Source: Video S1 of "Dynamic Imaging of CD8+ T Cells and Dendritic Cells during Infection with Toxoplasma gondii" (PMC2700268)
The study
The authors transfer GFP-expressing OT1 CD8+ T cells, whose receptor recognises an ovalbumin peptide, into mice. The mice are left uninfected or infected intraperitoneally with Toxoplasma gondii (Prugniaud strain) engineered to secrete ovalbumin (PruOVA). Lymph nodes are removed, kept at 37°C in perfused, oxygenated medium and imaged by 2-photon microscopy.

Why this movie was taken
To record T cell behaviour in the lymph node. The caption describes two panels, uninfected (left) and PruOVA infected, day 5 (the other panel), but the frames here show only one unlabelled panel; which condition it is cannot be confirmed. Green: OT1 GFP T cells. Blue: not defined in this caption; probably second harmonic signal from collagen, which the paper uses to identify the lymph node capsule. Parasites are not labelled. Each frame is a maximum projection of a 30 µm stack. The clock (hh:mm:ss) runs from 0 to 15 min over 31 frames, about 30 s apart. The axis arrows mark 49 µm.

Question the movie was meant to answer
How do the T cells move and look in the lymph node over 15 minutes, and does this depend on infection?

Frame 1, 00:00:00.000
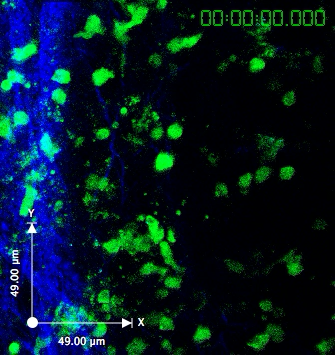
The system is a lymph node kept alive outside the mouse, in which GFP-expressing OT1 CD8+ T cells search for their antigen, an ovalbumin peptide on MHC class I. In uninfected nodes, naive T cells are known to crawl quickly over a stromal network, briefly sampling dendritic cells. Recognising peptide typically slows or arrests them, and activated cells later enlarge, divide and regain motility. The experiment asks whether infection with ovalbumin-secreting Toxoplasma changes this behaviour. Dendritic cells and parasites are unlabelled, so any contact with them must be inferred.

At time zero, OT1 cells occupy both a dense band of probable collagen, likely the capsule, and the tissue beside it, where a thin branching strand may be a fibre of the supporting scaffold. Overlap with the band does not prove that cells are inside it, because 30 µm of depth is projected. Many cells are rounded and roughly 7–10 µm across; others are elongated or drawn out at one end, shapes suggesting crawling. Several crowd together below the strand, perhaps around a shared antigen-presenting cell, or merely overlapping in depth. Fine, speckled GFP patches could be cell fragments, material engulfed by phagocytes, or dim, deeper cells. One frame shows neither speed nor arrest, and cannot establish infection status.

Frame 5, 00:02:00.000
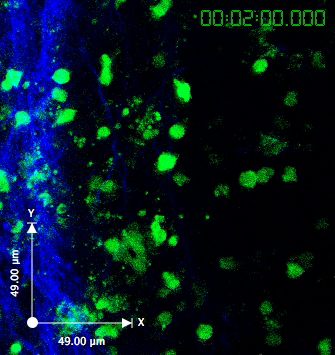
The OT1 population splits into migrating and nearly stationary cells, even among close neighbours, so the explant clearly still supports crawling. One cell moves leftward, turns and crawls down beside a fine fibre, trailing a narrow rear, probably the uropod, where myosin contraction pulls the cell body forward. It covers roughly 30 µm in two minutes, near the brisk pace known for naive T cells. Another squeezes out from the edge of the collagen band, and a third goes from rounded to elongated near the branching strand.

Meanwhile, several rounded cells by the band and beyond the strand hold position apart from slight shared tissue drift. They may be held by peptide–MHC contacts, pausing, or unhealthy. In the crowd below, dimmer cells shift to surround an unlabelled gap, which could contain an antigen-presenting cell or be a chance opening. The speckled patch persists in place, favouring fragments or phagocytosed material over a crawling cell. This mixture does not settle infection status.

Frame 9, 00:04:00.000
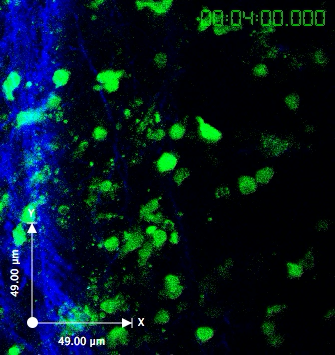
Migrating OT1 cells keep their pace, and their paths make them meet and part. The cell that emerged from the collagen band crosses to the thin fibre, broad in front and tapered behind, and reaches the elongated cell there, about 27 µm away, so that the two can no longer be told apart. They may be touching, or only overlapping in depth. A second cell stretches, narrows and then fills out ahead of a retained tail as it travels about 24 µm away from the band, the cycle expected when actin pushes the front and myosin retracts the rear. Both average roughly 12–14 µm/min.

Several cells near these routes, including a large bright one, still stay put. Such close neighbours argue against a general lack of oxygen or warmth, but cannot separate antigen-induced arrest from poor health. In the crowd, the unlabelled gap is never filled; instead the ring of dimmer cells around it opens within about a minute and the cells spread apart, one toward the strand. That weakens the idea of a stable cluster around an antigen-presenting cell. Infection status remains open.

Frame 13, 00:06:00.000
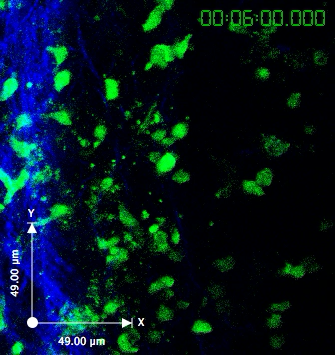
The OT1 cells that met at the thin fibre part again within a minute, so their contact, if real, was brief rather than a stable cluster. One stretches and leaves at about 13 µm/min behind a long tail, while the other stays by the fibre and reorients along it; having merged, they cannot be told apart by identity. By six minutes the leaving cell touches or overlaps another T cell crawling toward it from the opposite side.

Two further cells stretch out of the collagen band's edge, bodies ahead and thin tails behind, as expected if the rear detaches last from a tight passage. The fast cell beyond the strand travels on, then shrinks and fades within about a minute, most likely by crawling out of the imaged depth; no fragments appear that would suggest death.

The large bright cell and its rounded neighbour still hold position, now for six minutes. That strengthens sustained arrest over a short pause, but not antigen over poor health.

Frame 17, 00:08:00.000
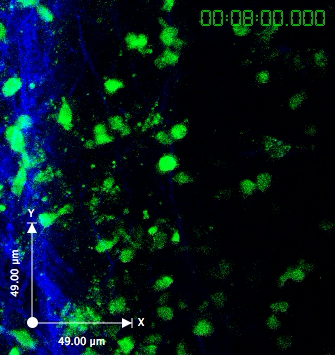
OT1 cells travel both ways at the collagen band, so it is not just a place they leave. One cell beside it turns back and crosses it at about 16 µm/min, flattening as it goes, though the projection hides whether it passes through the collagen or over it. A rounded neighbour that had held its place at the band's edge since the start now elongates and crawls along the edge at about 8–9 µm/min, tail behind. A hold of more than five minutes can therefore be reversible, whatever imposed it. Lower down, a cell I took to be leaving shifts its bulk back into its thin band-side end, so that "tail" was either a leading process or the cell has reversed polarity. Its counterpart further up dims within 30 seconds, probably by leaving the imaged depth.

The T cells that met near six minutes separate within about 90 seconds, another brief encounter. A dim T cell appears at the speckled GFP patch beyond the branching strand and crawls off toward the band, while the patch stays. The cell by the thin fibre changes shape but barely advances, suggesting active cortical actin without productive migration, so for this cell poor health looks less likely. The large bright cell still holds position. Infection status remains unresolved.

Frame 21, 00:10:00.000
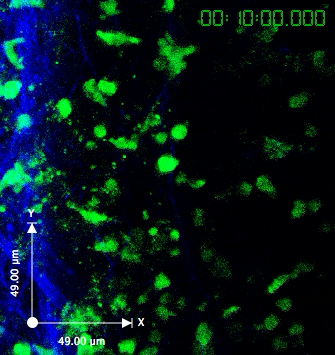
The OT1 cells continue to stop, repolarise and restart. The lower cell whose bulk had returned to the collagen band does not stay: its body refills the arm pointing into the tissue, rounds up by nine minutes, then crawls off with a narrow tail, about 22 µm in two minutes. My earlier "return" was therefore a brief reversal, probably while competing actin-rich fronts settled a direction. The cell beside the band shifts its mass back and forth, then rounds up almost where it began, so reshaping alone does not produce travel.

Between the band and the branching strand, a small round T cell that has held its place since the start is met by two others: the dim one from the speckled patch, and another that had appeared beside it. By about 9:30 the dim one has moved on to the slow cell by the thin fibre and the second has stretched away, leaving the round cell in its old spot. Contact or overlap with crawlers did not dislodge it. Higher up, neighbouring cells join into a lobed mass: real clustering, perhaps on an unlabelled dendritic cell, or overlap.

The large bright cell has now held for ten minutes, compatible with antigen arrest but not diagnostic of infection.

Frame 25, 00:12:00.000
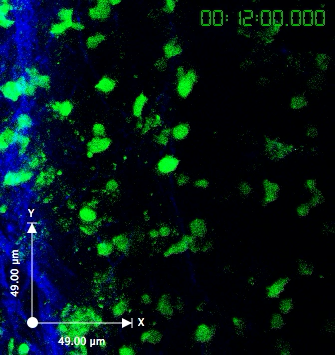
The lobed mass of OT1 cells comes apart, so I now read it as a passing meeting or overlap, not a stable cluster around a dendritic cell. By 11 minutes a bright cell has drawn away behind a long trailing process, which then shortens as the cell fills out, probably by myosin-driven rear retraction. Two dimmer cells remain near the original site.

Another T cell crawls to the speckled GFP patch, overlaps its near edge for about a minute, then turns and leaves along that same side rather than crossing it. The patch stays, which fits debris held by a stationary phagocyte that T cells sample, or an obstacle they skirt. Elsewhere a dim cell leaves its bright neighbour, covering about 26 µm in two minutes while the neighbour stays put.

The lower cell that had left the collagen band stops and rounds up, showing that crawlers can pause. The collagen band has lost about 13 µm of its tissue side since the start while anchored cells have shifted only a few micrometres, so the imaged depth is probably drifting slowly, and cells that dim in place need not have left. The large bright cell and its rounded neighbour have now held for 12 minutes, but neither cause nor infection status is resolved.

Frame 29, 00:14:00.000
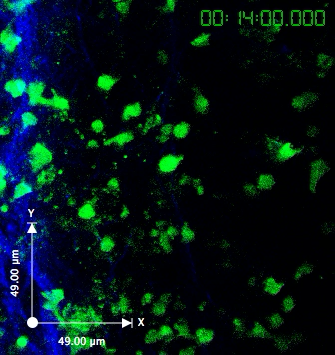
Some OT1 cells become linked by long processes this interval, stretching where they might be caught or in contact. Between 12:30 and 13:30 a cell beside the collagen band and its tissue-side neighbour come to share two thin arms around an unlabelled gap. By 14 minutes the upper arm has shrunk to a spike while the lower still joins them. They may be passing around an obstacle, perhaps an unlabelled cell, or merely overlapping in depth.

Below them, one of a close pair extends and crawls away, about 12 µm, as its rounder partner stays put; the partner is the small round cell that has held between the band and the strand. The leaving cell's tail ends at a small GFP body, which remains when the cell moves on. That body had been sitting in the same place for several minutes before this cell arrived, so it was passed over, not shed here. Its origin, whether a fragment or the edge of a deeper cell, is unknown.

A bright T cell appears over a distant speckled patch within a minute, probably entering the imaged depth. The large bright cell, still anchored, pushes out a small protrusion, so death is a less likely reason for its arrest; antigen contact remains unproven.

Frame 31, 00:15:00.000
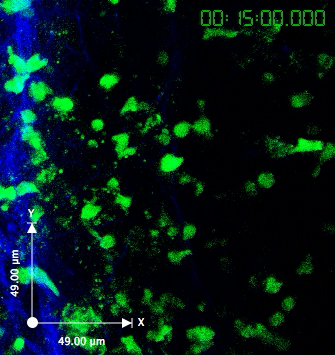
The OT1 cells end as they began, with brisk crawlers among anchored neighbours. The pair linked beside the collagen band loses its remaining arm between 14:30 and 15:00, and both cells round up nearly in place, so this too was a brief contact or an overlap in depth. Just below, a large rounded body draws out within 30 seconds into a lobed strand about 20 µm long, its upper end reaching the round cell in the band. The lobes stay joined, so this could be one T cell stretching or two overlapping cells beginning to part.

The bright T cell on the distant speckled patch stretches off it, about 11 µm in one minute, and meets a dimmer cell. The patch stays put again, supporting material held by a stationary cell. Another crawler comes alongside the rounded neighbour of the large bright cell without displacing it, its trailing tail nearly pinched off.

Those two, and the small round cell between the band and the strand, have now held for all 15 minutes, each shifting only about 4 µm. Sustained arrest therefore coexists with naive-like crawling here, but without the second panel or labelled dendritic cells, neither antigen nor infection can be assigned as the cause.

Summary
OT1 CD8+ T cells search the node by crawling: actin is expected to push the front while myosin retracts the rear. Throughout the 15 minutes, motile cells moved among anchored ones. Crawlers typically covered 11–16 µm/min while tracked, with one following the collagen band at about 8–9 µm/min. They stretched, trailed narrow tails, paused and restarted. From 4 to 8 minutes, cells met at the thin fibre and further into the tissue, and parted within about 90 seconds. Between 6 and 10 minutes, cells left, crossed and followed the probable capsule; one that had been still for over five minutes began to crawl, and one briefly reversed before entering the tissue. Apparent clusters came apart: the ring around the gap in the crowd opened by 3 minutes, the lobed mass separated by 11, and the pair linked beside the band parted by 15. The large bright cell, its rounded neighbour and a small round cell nearer the band kept their places throughout. The bright cell still changed shape, so it was probably alive. Dendritic cells, antigen and parasites were never visible.

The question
The movie answers the question partly. It shows how these T cells look and move: rounded, elongated and tailed cells coexist, and brisk crawling alternates with pauses. The 2–4, 6–8 and 10–12 minute frames show migration best; the large bright cell at 0, 4, 8, 12 and 15 minutes shows sustained arrest. In a rough automated count, 11 of 29 GFP bodies seen at the start, debris patches included, still had a counterpart within a cell diameter at nearly every later check. The same count gave 3 of 6 in this paper's movie at 36 hours of infection, captioned as prolonged contacts with dendritic cells, and 0 of 25 at day 3, captioned as short contacts or none. This field therefore falls between them, but cell density and brightness differ.

It does not show whether infection changes this behaviour, because only one panel of unknown condition is visible. The many OT1 cells beside the probable capsule lean weakly toward the infected node, since captions of this paper's other movies place OT1 cells near the capsule during infection; the choice of field could explain it too. Naive-like speeds do not prove an uninfected node, since activated cells can regain motility; arrest does not prove antigen recognition. The imaged depth also appears to drift slowly, thinning the collagen band, so visible tracks are incomplete.

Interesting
Large speckled GFP bodies stay in place all movie: one about 20 µm across at the lower collagen band, another in the distant tissue. T cells come up to such patches and move on, at about 7, 11 and 14 minutes. They could be macrophages holding T cell debris, or autofluorescent cells. I am moderately sure they are not crawling T cells. Sinus macrophages beneath the capsule are thought to be poorly phagocytic (PMC3365896), so another macrophage type may be likelier. Macrophage labelling (CD169, F4/80), spectral imaging and three-dimensional imaging would test this.

Arrested cells sit within a few cell widths of crawlers, and passing T cells do not dislodge them. Local peptide presentation could hold them, but my confidence is low. Labelled dendritic cells, a T cell calcium reporter, non-specific T cells in the same node and MHC class I blockade would separate antigen from poor health.

Cells move along and across the probable capsule in both directions. This could reflect movement in the subcapsular sinus, where activated CD4 T cells arriving in lymph crawl on the sinus floor at about 12 µm/min before entering the node (PMC7048855). The movement is clear, the crossing is not. Labelling sinus endothelium (LYVE-1) and tracking cells in three dimensions would resolve it.

